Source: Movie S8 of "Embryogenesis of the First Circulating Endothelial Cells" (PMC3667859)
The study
The authors film live transgenic quail embryos, Tg(tie1:H2B-eYFP), to follow endothelial cells during early vessel formation and the first stages of blood flow. They also use electroporation, antibody labelling and transplantation to examine where labelled cells come from and how they behave.

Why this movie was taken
It is a closer confocal view of large vessels inside the embryo, complementing wide-field recordings of whole embryos. It shows the paired dorsal aortae and the medial-most parts of the lateral vascular network, from about stage HH13. Green (pseudo-colour) is nuclear YFP driven by the Tie1 promoter, marking endothelial cells; early blood-forming cells can also express Tie1. Single panel, Zeiss 510 META, 20x/0.5 objective, one frame about every 11 min. The printed clock runs from 0 to about 10 h 53 min (the caption says 13 h). Scale bar 100 µm. The caption says one image plane, but the frames show a 3D box with a Z axis, so this is unsure.

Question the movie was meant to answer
How do Tie1-YFP cells in and beside the dorsal aortae behave over these hours?

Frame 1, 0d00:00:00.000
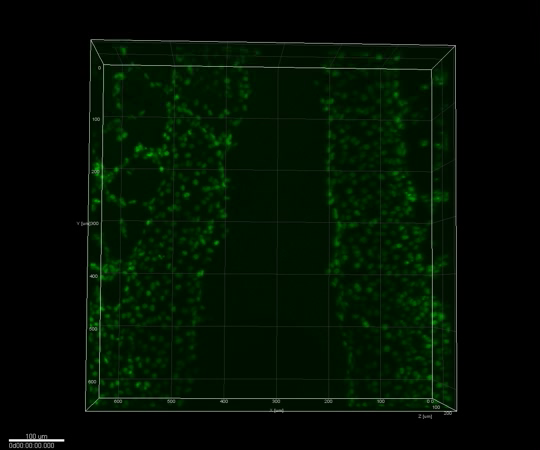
The dorsal aortae are the embryo's first large arteries, paired endothelial tubes either side of the midline axis. Each connects laterally with a plexus of smaller vessels, which is remodelled as blood flow begins. Their cells can divide, change neighbours or migrate within the wall, and cells from the plexus or nearby mesoderm may join them. The Tie1 reporter marks nuclei, so tracking it can reveal movement, division and recruitment, but it shows neither cell borders nor lumen, and some labelled cells could be blood-forming.

At about HH13 both aortae are already assembled: each is a broad, continuous field of separate nuclei, more than 100 µm across. Nuclei line up along much of the medial edges, probably where the curved wall is seen side-on. The tissue between the aortae holds almost no Tie1-positive cells; in other avian work, BMP antagonists from the notochord keep the midline avascular. This gap is wider at one end of the field, where the aortae also blend more into the lateral network, perhaps the less mature, caudal end.

Laterally, cords of crowded nuclei enclose unlabelled islands, one roughly 100 µm wide, and join the aortic wall. These junctions are possible routes for cell exchange, but one frame cannot show movement or flow.

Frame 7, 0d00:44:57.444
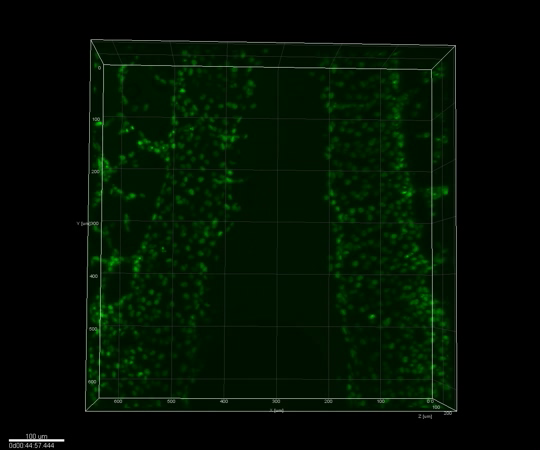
The aorta is becoming more distinct from the lateral plexus. Along the lateral flank of one aorta, scattered nuclei fall into a nearly single-file border, and a row also sharpens on the other. Beside the first, the cord bounding the large unlabelled island loses its row of nuclei at the aortic end, so the island opens toward its neighbour. Other cords still reach the wall. Endothelial cells are probably consolidating into a lateral wall as some connections are pruned; stretched, nucleus-free links could remain unseen.

Medially, the same aorta sends small groups of nuclei some 25–35 µm toward the midline, the two clearest about 85 µm apart. The spacing suggests early intersegmental sprouts, though somites are not visible and wall bulging between them is possible.

Aortic and plexus nuclei also shift together by about 12 µm along the axis, toward the narrow end, and the first aorta and its plexus move about 10 µm toward the midline. This shared movement suggests tissue movement or drift rather than individual migration, and no clear cell entry from the plexus is seen.

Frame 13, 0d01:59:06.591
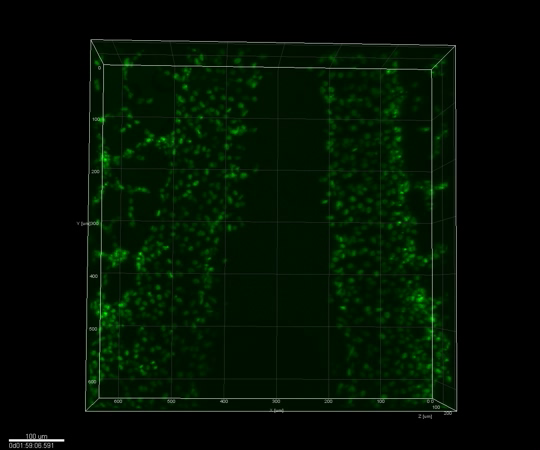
The two aortae draw closer along nearly the whole field, mainly because the aorta that bears the medial cell groups moves inward. The sparse midline gap narrows by roughly 10–20 µm at most levels, while the opposite medial edge hardly shifts. Axial drift toward the narrow end would instead bring wider gap into view, so it cannot explain this. The plexus beside the moving aorta also shifts about 10 µm medially, which favours transport with surrounding tissue over medial widening of the wall alone. In amniotes, the aortae later fuse at the midline.

One medial group lengthens to roughly 50 µm from the wall, about twice its earlier reach, with a nucleus at its tip, while the groups keep their spacing. This supports early intersegmental sprouting. In the opposite aorta, a bright compact nucleus gives way to a close bright pair, probably a division, so proliferation may add wall cells.

Laterally, the cord beside the large island still ends about 20 µm short of the wall, but it sends a single-file side branch of some 60 µm into the island, so its cells are not simply retreating. Another cord stays attached, but cell entry is not resolved.

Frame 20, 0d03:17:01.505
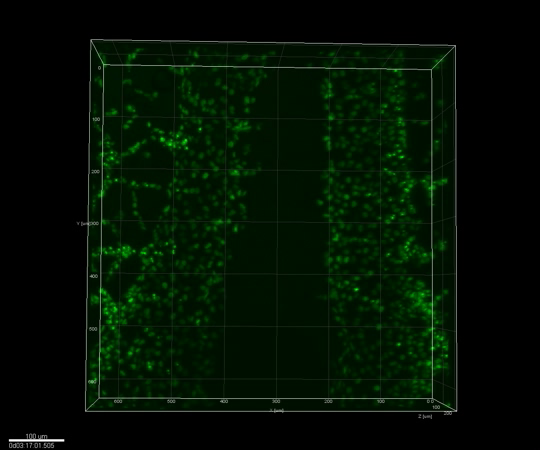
Endothelial cells of the plexus extend their cords, and at one junction compact cells spread over the aorta. The cord beside the large island gains nuclei but still ends about 20 µm short of the lateral border. A separate row of nuclei lines up opposite it within the aortic field, so a nucleus-free link could exist, but none is shown. Its side branch lengthens from roughly 60 to 85 µm and slants toward the aortic edge, by migration or stretching, which weakens my pruning reading.

At the next junction caudally, if the wide-gap end is caudal, two clusters merge into one line, continued by a file of small, bright nuclei reaching some 60 µm over the aortic edge. Plexus cells may be moving onto or into the aorta, but projection through depth cannot show whether they enter its wall. They could be dividing or blood-forming cells, or loosely attached endothelial cells; another movie of this study marks a single Tie1-positive cell rolling slowly along a small vessel.

Medially, the projecting groups persist without further extension. Convergence continues, by about 10–20 µm over most of the field, and the opposite aorta now shifts inward too.

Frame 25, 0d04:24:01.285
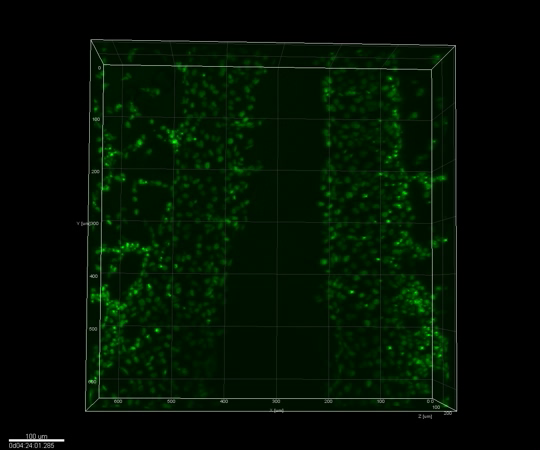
Compact Tie1-positive cells now leave the end of the caudal cord and spread along or over the aortic edge. The file of small, bright nuclei loosens into a scatter several tens of µm deep into the aortic field. Many cannot be matched from one frame to the next, whereas most neighbouring wall nuclei can. Rolling endothelial cells or blood-forming cells shifted by flow would fit; division or changes in depth remain possible. I give no speed, because a 39-minute step on the printed clock moves wall nuclei no further than its five-minute steps do. The frames are probably evenly spaced, about 11 minutes apart.

The cord itself is remodelling around an unlabelled island that opens just caudal to it, with a curved row of nuclei closing the aortic side. Rostrally, the large island's cord advances its last 10–20 µm until its tip all but meets the aortic border, so this link is being made rather than lost, though a break opens nearer its lateral end. Its side branch reaches toward the aortic edge, then breaks and shortens. Plexus links thus appear to be selectively strengthened or lost.

Medially, the longer group shortens a little. Convergence stalls midway along the field but continues by about 15 µm caudally.

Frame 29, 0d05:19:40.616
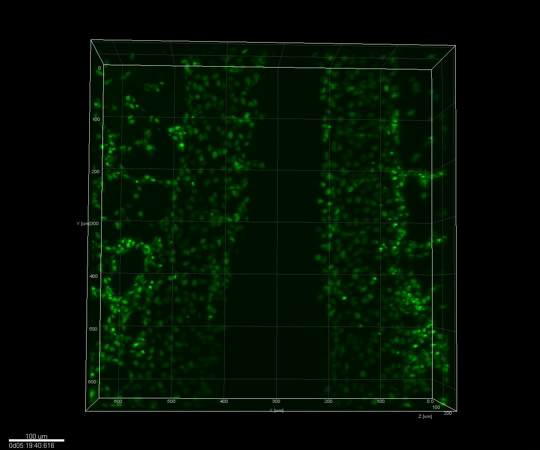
Endothelial cells of the plexus are turning an irregular mesh into a few definite channels beside the aorta. The large island's cord completes its contact with the aortic border, fills the break on its lateral side over about three frames, and by 5 h 20 min runs as a straight, nearly single-file row. Meanwhile its side branch comes apart, leaving isolated nuclei within the island. Cells may be moving into the favoured link, with tension straightening it. In other vascular beds, flow selects such channels, but flow is not visible here.

Around the caudal island, nuclei thicken the wall at the rostral, aortic corner, where compact cells gather as their scatter over the aorta thins. Cells that had only rolled or drifted there could leave in this way, and lasting entry into the wall remains unproven.

The opposite aorta's lateral nuclei condense into a clearer column facing an unlabelled island, consistent with a consolidating wall. Medially, the projecting groups persist without clear extension, and the midline gap narrows by only about 5–10 µm.

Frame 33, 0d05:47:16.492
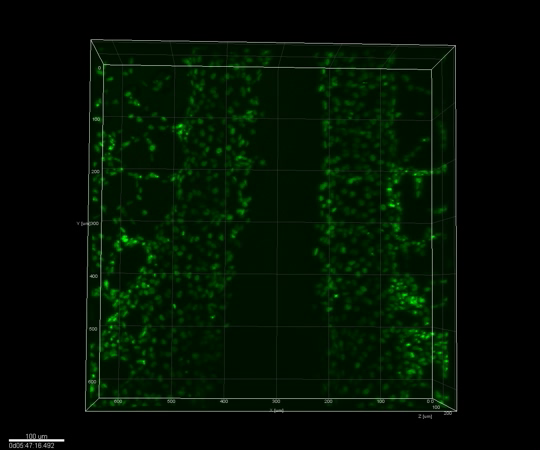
Plexus endothelial cells are still exchanging and rearranging links, so the channels I called definite are not yet fixed. The large island's cord stays straight, but its nuclei bunch midway and leave a nucleus-poor stretch of about 20–30 µm before the aortic border. Cells have probably moved or spread along it; a thin link could persist there, so this is not proof of disconnection.

The caudal cord tightens into an arch of bright nuclei, which then gather at its lateral end, away from the aorta. This weakens my idea of steady movement toward the aortic wall: traffic along these cords seems to run both ways.

Beside the opposite aorta, the cord gains a short branch of roughly 40 µm into the unlabelled island. A diagonal file of nuclei forms on its rostral side, with one compact nucleus near the outer end. Both persist over several frames, suggesting sprouting or cell rearrangement, although depth shifts could contribute.

The opposite aorta's nuclei now slide rostrally faster than the plexus beside them, by about 11 µm against 3 µm. Endothelial cells in younger quail aortae also move toward the heart, against the flow (PMC2939056). Medially, the gap narrows by a further 5–15 µm.

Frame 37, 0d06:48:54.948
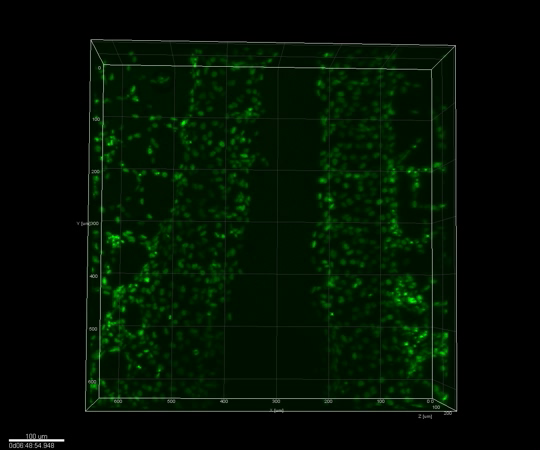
Plexus endothelial cells beside the opposite aorta now seem to be building a new loop. The short branch lengthens from about 40 to 60 µm, then turns laterally to meet a row of nuclei, subdividing the unlabelled island. Its persistence and growth favour sprouting followed by anastomosis over a depth shift, although nuclei alone cannot show a joined lumen.

Rostral to that cord, one compact nucleus can be followed from frame to frame. It moves about 25 µm along the diagonal file toward the aorta, in small steps as expected of a crawling cell. Along the aortic wall, rostral bright nuclei dim while those near the next junction stay bright; migration along the wall is possible but not shown. The whole aortic sheet again slides about 8 µm further rostrally than its plexus.

In the first aorta, the compact cells at the rostral junction disperse along the border, which becomes more nearly single-file, as expected of a consolidating wall. The caudal cord parts early: compact nuclei remain at its lateral end while others gather at the aortic corner, with a sparse stretch between. The large island's cord partly refills its gap, and its side branch persists as a few nuclei, so that link was not lost. The medial groups persist and the gap narrows slightly.

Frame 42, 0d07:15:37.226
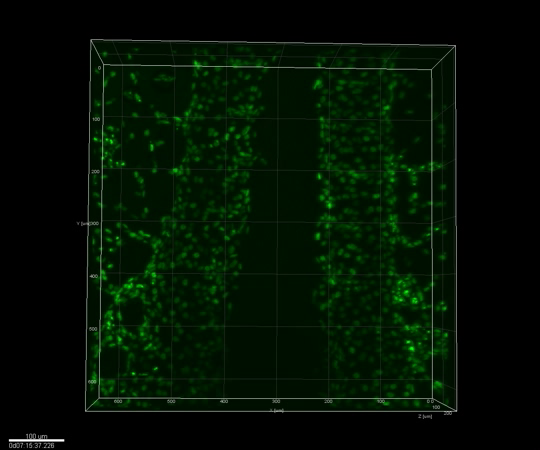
Plexus endothelial cells re-establish the caudal cord, so the parting I described was temporary. The compact cluster at its lateral end breaks up, mostly between two successive frames, and a diagonal file of stretched nuclei now leads to the aortic corner. Such elongation suggests endothelial cells migrating along the link or pulled by tension. The compact nuclei change too abruptly to follow; endothelial or blood-forming cells released into flow are possible, but so is a depth change.

Rostrally, the large island's cord does the opposite. It loses nuclei midway over two or three frames, leaving a few at the aortic border while the side branch persists, so this link is thinning or stretching without clearly breaking.

Beside the opposite aorta, the compact nucleus in the diagonal file travels almost another 30 µm and nears the aortic border beside the cord. The file shortens behind it, leaving a separate outer nucleus. This is the clearest case so far of a plexus cell migrating toward the aorta, although I cannot see whether it joins the wall. The new loop's nuclei become more widely spaced, and its connection remains unproven. That aorta again moves about 7 µm further rostrally than its plexus. The medial groups become shallower as the wall between them advances, while the midline gap changes little.

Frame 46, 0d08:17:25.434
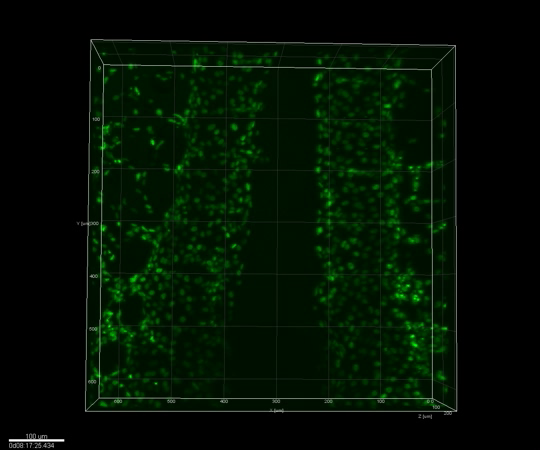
Endothelial cells in the first aorta's plexus keep the caudal channels while more rostral links loosen. The caudal cord holds its link. Its stretched nuclei draw together beside the aortic corner, probably as cells move or crowd toward the wall. The aortic side of its island stays a compact row.

The thick bridge separating that island from a smaller one farther caudally loosens. Its nuclei thin out laterally and now scatter toward the aortic border. Cells may be spreading into the wall, but I cannot follow them or exclude overlap in depth. Rostrally, the large island's cord no longer forms a continuous row: a few nuclei remain at the border, and its side branch survives as spaced nuclei.

Beside the opposite aorta, the compact nucleus that travelled down the diagonal file stops at the aortic border and stays there. Nuclei refill the new loop's branch near its parent cord, so the earlier spacing was not regression. The empty strip between this branch and the aorta begins to fill with nuclei, by wall widening, plexus cells joining it, or overlap in depth. The next row caudally loses nuclei midway, perhaps through stretching or pruning. The medial groups become shallower and the gap narrows by a few µm.

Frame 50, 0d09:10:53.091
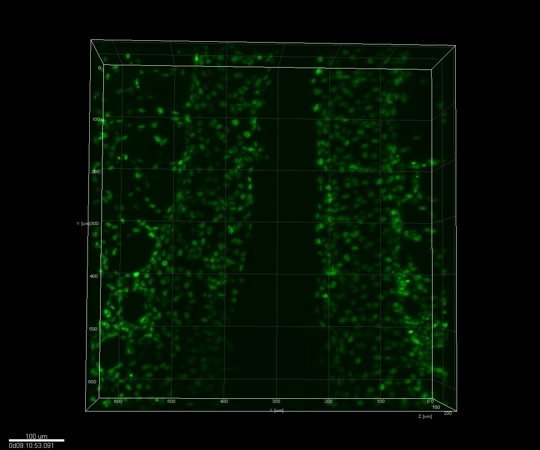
Endothelial cells of the plexus are tidying their junctions into cleaner rings beside both aortae, while one channel begins to merge with an aorta. Next to the first aorta, the loosened bridge between the two caudal islands draws into a slimmer strip with one bright, compact nucleus on its rim. Both islands become rounder, and the smaller gains a nearly continuous ring of nuclei. This probably reflects cells aligning along channel walls, perhaps under tension or lumen pressure, neither of which is visible.

Beside the opposite aorta, a short diagonal row ties the base of the new loop to the aortic wall, and nuclei now occupy the strip between the loop's branch and the aorta. In chick membrane capillaries, channels coalesce as the tissue islands between them vanish (PMC8669669); the same may happen here, although overlap in depth could mimic it. The compact nucleus that came down the diagonal file still sits at the aortic border. Two caudal clusters of compact cells loosen around an unlabelled island, and nuclei line its aortic side.

In the plexus lateral to the large island, a close pair of small, bright nuclei separates from about 8 to 12 µm. The pair was already present about 2 h ago, so it is not a fresh division. The midline gap narrows by a few µm more.

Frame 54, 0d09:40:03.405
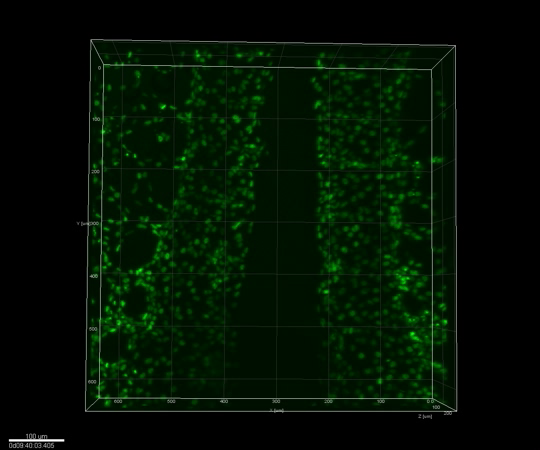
Endothelial cells now appear to divide in both the aortic wall and the plexus, while the vessel pattern mostly holds. Near the medial edge of the first aorta, a nucleus becomes compact and bright, then within two frames stretches into a streak some 15–20 µm long, as in chromosome separation. In the rostral plexus, a large, bright nucleus brightens further and condenses, consistent with entry into mitosis, though separate daughters are not yet seen. Because the reporter labels histone H2B, condensed chromosomes look compact and bright; in this quail line, nuclei shrink and brighten as they enter mitosis (PMC2939056). I should therefore have given division more weight for the small bright nuclei I linked to flow-shifted blood-forming cells.

The small bright pair in the plexus stays close and compact, separating only slightly. The caudal islands keep their nuclear rims, but the strip between them widens again as nuclei gather there, so it is still remodelling. Beside the opposite aorta, the new loop's branch becomes sparse midway, while nuclei fill the space between it and the aorta, so the branch is harder to tell from the aortic border. The medial groups are now shallow, and the midline gap still narrows by a few µm.

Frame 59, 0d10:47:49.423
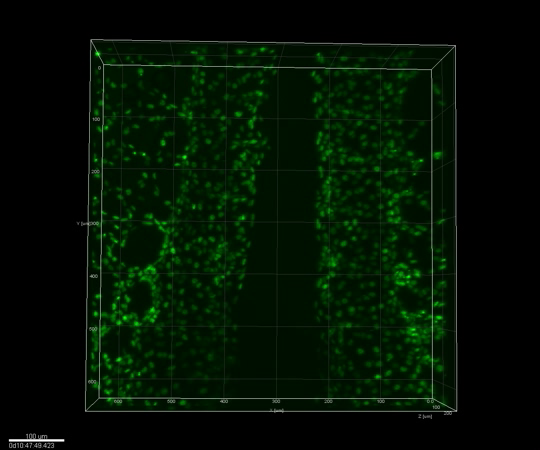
An endothelial nucleus in the rostral plexus of the first aorta now completes a division. The condensed nucleus splits at about 9 h 45 min into two parts, which lie some 13 µm apart in the next frames and become equally bright, as expected when chromosomes are shared between daughters. The bright streak in the aorta also resolves into a pair of nuclei about 15 µm apart, but one stays nearly twice as bright as the other, so division is less certain there. The older pair of small bright nuclei stays compact and drifts from about 14 to 18 µm apart; dying or blood-forming cells are possible.

The cords of that rostral plexus have given way to scattered nuclei, which increase in number across the former islands. Division contributes, and cells may also spread or enter from outside the field. Caudally, the two islands keep their rims. The smaller holds a steady area of roughly 2,000 µm², crowded nuclei enclose its aortic side, and the strip between the islands gathers toward the aorta.

Beside the opposite aorta, nuclei crowd into tighter junctions on both sides of an island, and nuclei persist in the strip beside the loop's remaining branch. The midline gap narrows by several µm more. Lasting entry of plexus cells into the aortic wall is still unproven.

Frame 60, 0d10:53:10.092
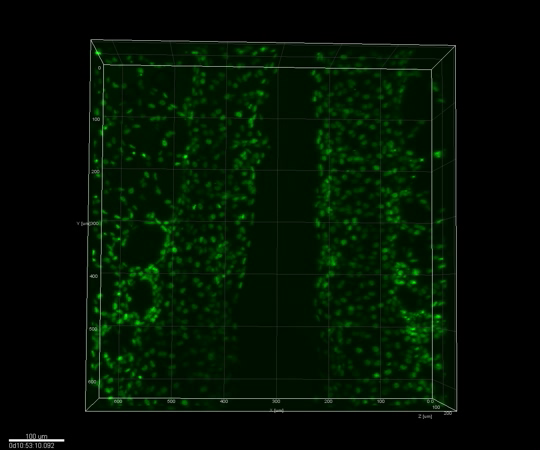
Endothelial cells hold their arrangement over this last step. Nuclei in the aortic walls and the rings around both caudal islands can mostly be matched one to one between frames, moving no more than a few µm, as expected of cells anchored in a wall. Even the compact nuclei crowded at the aortic side of the smaller island stay put, which gives no support to the idea that flow carries such cells here, though fast circulating cells would be blurred or missed. A few condensed nuclei remain in the aorta and plexus.

Over the whole movie, the aortae draw closer throughout, fastest early, while plexus cells beside them repeatedly remodel their links. The plexus moves medially as far as the aortae, so tissue transport probably carries both. Along the axis they differ: nuclei of the opposite aorta travel rostrally about 40 µm further than their plexus, those of the first about 20 µm, as if aortic cells advance within their tissue. One compact cell moved from the plexus to the opposite aortic border, and a strip beside that aorta filled with nuclei; recruitment is therefore likely there but unproven. One medial group reached about 50 µm early, then grew shallower as the wall advanced, so calling these groups intersegmental sprouts remains tentative.

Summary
Endothelial cells here maintain two large arteries that keep drawing together while the plexus at their sides is continually remodelled. At 0 h, both aortae are already broad fields of Tie1-positive nuclei flanking an almost unlabelled midline. Midway along the field, the gap falls from about 195 to 150 µm by 3 h 17 min, to about 133 µm by 6 h 49 min and to about 113 µm at the end, so convergence slows but does not stop. Aortic nuclei also move about 100 µm rostrally, further than the plexus beside them.

Plexus links thin, refill, branch and reconnect. Beside the first aorta, a cord reaches the border soon after 4 h 24 min but has dissolved by 8 h 17 min, while the caudal cord parts and is re-established by 7 h 16 min. Beside the other, a branch forms a loop by 6 h 49 min, and the strip between it and the aorta fills with nuclei from about 8 h 10 min. From 9 h 11 min, nuclei rim two rounder unlabelled islands. Probable divisions appear near 2 h and 9 h 40 min, and one in the plexus is clear at about 9 h 45 min. Flow or tension may guide this remodelling, but neither is visible. Times follow the printed clock; its 5- and 39-minute steps show equal movement, so the frames are probably evenly spaced at about 11 minutes and short intervals are unreliable.

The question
The movie answers partly. Aortic Tie1 cells mostly stay in a coherent sheet that shifts toward the midline and rostrally, with a few probable divisions (0 h to 10 h 53 min for the shift; about 2 h and 9 h 40 min for divisions). Cells beside the aortae are more changeable: they rearrange cords, branches and junctions while the aortae keep their form (3 h 17 min to 10 h 53 min). Compact cells scatter over the aortic edge at 3 h 17 min and 4 h 24 min, too changeably to follow. One compact plexus cell can be followed for about 60 µm along a diagonal file to the opposite aortic border, from about 5 h 37 min to 7 h 55 min, and remains there past 9 h. Whether it enters the wall is unresolved. Nuclear labelling, depth overlap and sparse sampling leave recruitment and cell identity unsettled.

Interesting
1. The aortae seem to move medially with their tissue, since the plexus beside each shifts as far as the aorta itself (68 against 76 µm on one side, 34 against 42 µm on the other). I am fairly confident. Co-labelling somites or matrix and tracking them with aortic nuclei would test this.

2. Along the axis, aortic nuclei outrun their plexus by about 20 µm on one side and 40 µm on the other, mostly between 5 h 20 min and 7 h 16 min on the latter. In younger quail embryos, aortic endothelial cells move toward the heart, against the flow (PMC2939056). Active upstream migration is my guess; a gradient of tissue movement could also do it. Labelled somites and reduced flow would separate these.

3. A strip beside the new loop fills with nuclei, as if a plexus channel were merging with the aorta. Coalescence of channels is described in chick membrane capillaries (PMC8669669). Confidence is moderate, because depth overlap could mimic it. Membrane and lumen labels would show whether the spaces join.

4. Medial cell groups recur about every 85 µm along mainly one aorta. One extends to about 50 µm by 2 h, then becomes shallower as the wall advances. They may be early intersegmental sprouts or bulges between somites. Confidence is low. Somite labelling, membrane imaging and later fixation for intersegmental vessels would separate these.

